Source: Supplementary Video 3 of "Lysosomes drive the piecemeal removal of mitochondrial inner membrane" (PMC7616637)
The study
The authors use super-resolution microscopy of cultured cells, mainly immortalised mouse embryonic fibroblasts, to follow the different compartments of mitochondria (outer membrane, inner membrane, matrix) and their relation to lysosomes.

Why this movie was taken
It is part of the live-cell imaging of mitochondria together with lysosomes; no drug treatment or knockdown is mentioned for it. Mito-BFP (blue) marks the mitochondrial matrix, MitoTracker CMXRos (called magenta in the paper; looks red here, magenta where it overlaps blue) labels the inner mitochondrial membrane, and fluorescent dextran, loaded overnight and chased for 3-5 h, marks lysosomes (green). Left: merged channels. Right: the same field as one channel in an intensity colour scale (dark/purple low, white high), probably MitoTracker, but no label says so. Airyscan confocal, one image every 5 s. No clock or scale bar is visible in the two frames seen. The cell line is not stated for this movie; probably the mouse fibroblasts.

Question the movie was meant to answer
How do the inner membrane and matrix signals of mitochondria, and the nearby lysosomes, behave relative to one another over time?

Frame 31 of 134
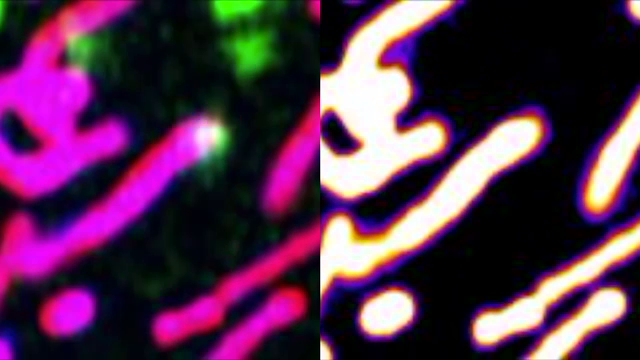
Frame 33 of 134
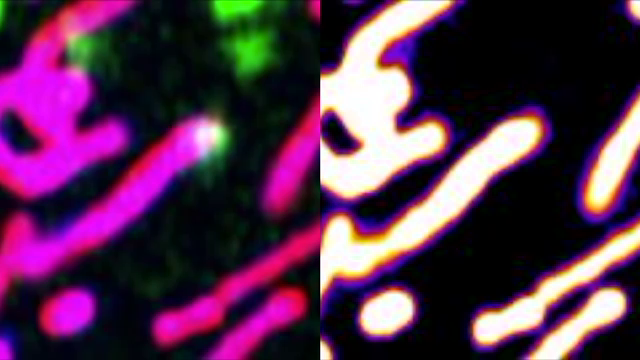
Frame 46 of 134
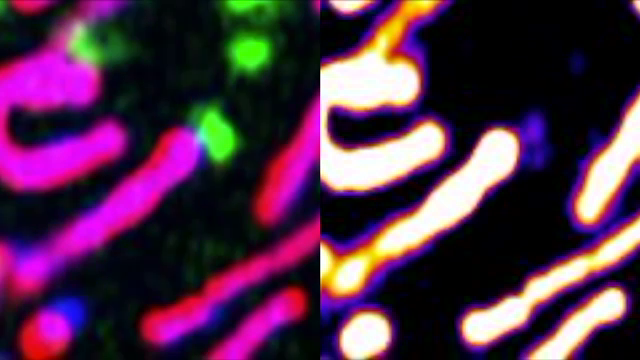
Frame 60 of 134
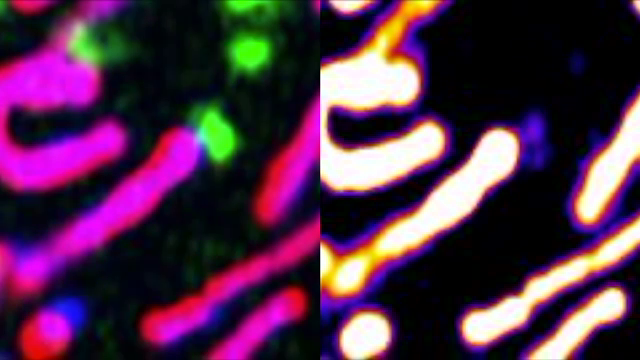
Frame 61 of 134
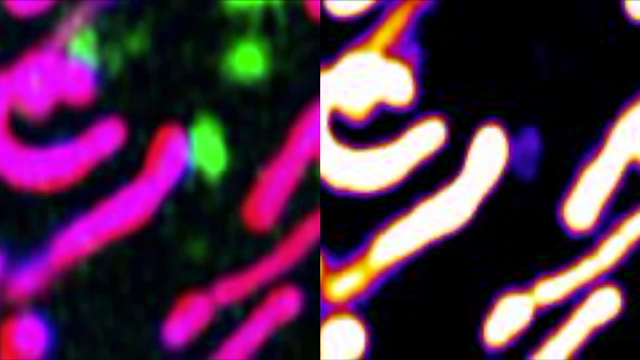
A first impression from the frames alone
Inner-membrane marker without obvious matrix marker leaves a mitochondrial tip with a lysosome. Seen: dextran overlaps the tip at 31. At 46-76 a lysosome beside the tip carries weak MitoTracker foci joined to the rod by faint signal, with Mito-BFP only at the interface. At 91 a clear gap separates them and the lysosome still carries MitoTracker. Established: whole-mitochondrion mitophagy or ordinary mitochondrial fragments should carry matrix too. Inference: the lysosome may take a small piece of inner membrane directly from a living tip within tens of seconds, leaving the mitochondrion intact, a microautophagy-like repair. No bud or engulfment was captured, identity between 31 and 46 is probable rather than certain, and trapped dye or Mito-BFP lost in acid remain possible.

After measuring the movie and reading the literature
Lysosome takes inner membrane from mitochondrial tip
In the one event this movie follows, a lysosome touches the end of a mitochondrion and leaves carrying inner-membrane dye with little matrix marker, which is exactly what the paper made the movie to show.

What this movie cannot test comes first: engulfment of a bud, membrane loss from the rod, and true absence of matrix are beyond its 5-s sampling and clipped display. What it shows is one event, in one lysosome, and that event is the paper's own example.

The movie has nine distinct images, 0 to 40 s. A lysosome nearly free of inner-membrane dye at 0 s (8) is weakly positive at 5 s (33), overlaps the rod's tip at 10 s, and then reads 58-95 from 15 to 30 s. At 30 s it is as far from any mitochondrion as at 0 s, with 95 against 8. Lysosome-free pixels 20-30 px from mitochondria read 5-8, so this is not blur. A faint link to the mitochondrion fades (255, 238, 127) and is replaced by a dark gap by 30 s.

Some measurements go against the simple story. Of 16 measurements of other lysosomes clear of mitochondria, 2 have mean dye above 30 and 3 a maximum above 100, all three cut by the image edge. Dye in a lysosome is thus not proof of the contact just seen, though earlier uptake would explain it. Blue matrix signal is present at the interface at 15-20 s and modestly at 35 s; it is near background only at 30 and 40 s, and mitochondrial rims of equal dye brightness vary widely in blue.

The paper supplies what the movie lacks: matrix and outer-membrane proteins are rare in these vesicles while inner-membrane proteins are common, the dye does not label other membranes, bafilomycin does not reveal hidden matrix, CLEM shows membrane whorls and herniation, and macroautophagy knockouts do not reduce them. A repair role remains the authors' inference.

Transfer repeats in 1 of 3 other movies opened, Video 4; Videos 9 and 10 are not clear.

Fig. 3g shows this field and marks this lysosome; Fig. 3h plots its dye rising with BFP flat; the text cites Supplementary Videos 3-4 for direct delivery into lysosomes. The 10-s point was taken during overlap, so the timing of the jump is softer than it looks, but the separated images still support transfer. Later papers treat VDIMs as established. The first reader's inference was sound, and nothing in it is new.

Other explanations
1. Dye transfer or free CMXRos held in lysosomes (about 7%). For: 2 of 16 non-target measurements have mean >30 and 3 of 16 max >100; a cluster touching a mitochondrion has foci (max 184) at 0 s. Against: most neighbours are dark, dye is focal, vesicle number does not depend on dye dose and dye does not label ER or Golgi (ED Fig. 2), and protein markers and CLEM agree. Earlier VDIMs would explain the other positive lysosomes equally well.
2. Small mitochondrial fragment with BFP hidden or lost in acid (about 5%). For: expected blue is only about 20-25 units above background with wide scatter; blue at the interface at 15-20 s. Against: SOD2 and PDH are rare in VDIMs and unchanged by bafilomycin.
3. Cargo already present, or a different lysosome after 10 s (about 3%). For: 5-s gaps, mean 33 at 5 s. Against: near background at 0 s; Fig. 3g marks it as the same lysosome.
4. Halo or dextran bleed-through (under 1%): at odds with checks.

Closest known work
PMC7616637 (source, opened): same event, same movie, same interpretation; nothing is left as new. 
PMC13085890 (opened): VDIMs in bladder cancer cells, MitoTracker-positive/TOM20-negative and co-localised with LAMP1; fixed cells, different stimulus, no live transfer. 
PMC11893173 (opened): SNX10 vesicles carrying COX-IV; p62- and LC3B-positive, so stated to differ from VDIMs. 
PMC10923902 (abstract only): inner-membrane exposure triggers mitophagy in apoptosis; whole damaged organelles rather than a piece of a living one.

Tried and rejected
Red in the merged panel as a dye measure: rejected, lysosomes look grey there in step with green. Exact linear intensity from the heat panel: rejected, Fire and inferno tables fitted badly (mean colour error 48 and 33), so all values are relative. Halo and bleed-through as causes: rejected. Loss of dye from the rod: not testable, clipped. First Video 4 tracking by hand positions caught mitochondrial edges in some frames and was replaced by an off-mitochondria search, which before frame 7 still picks another object.

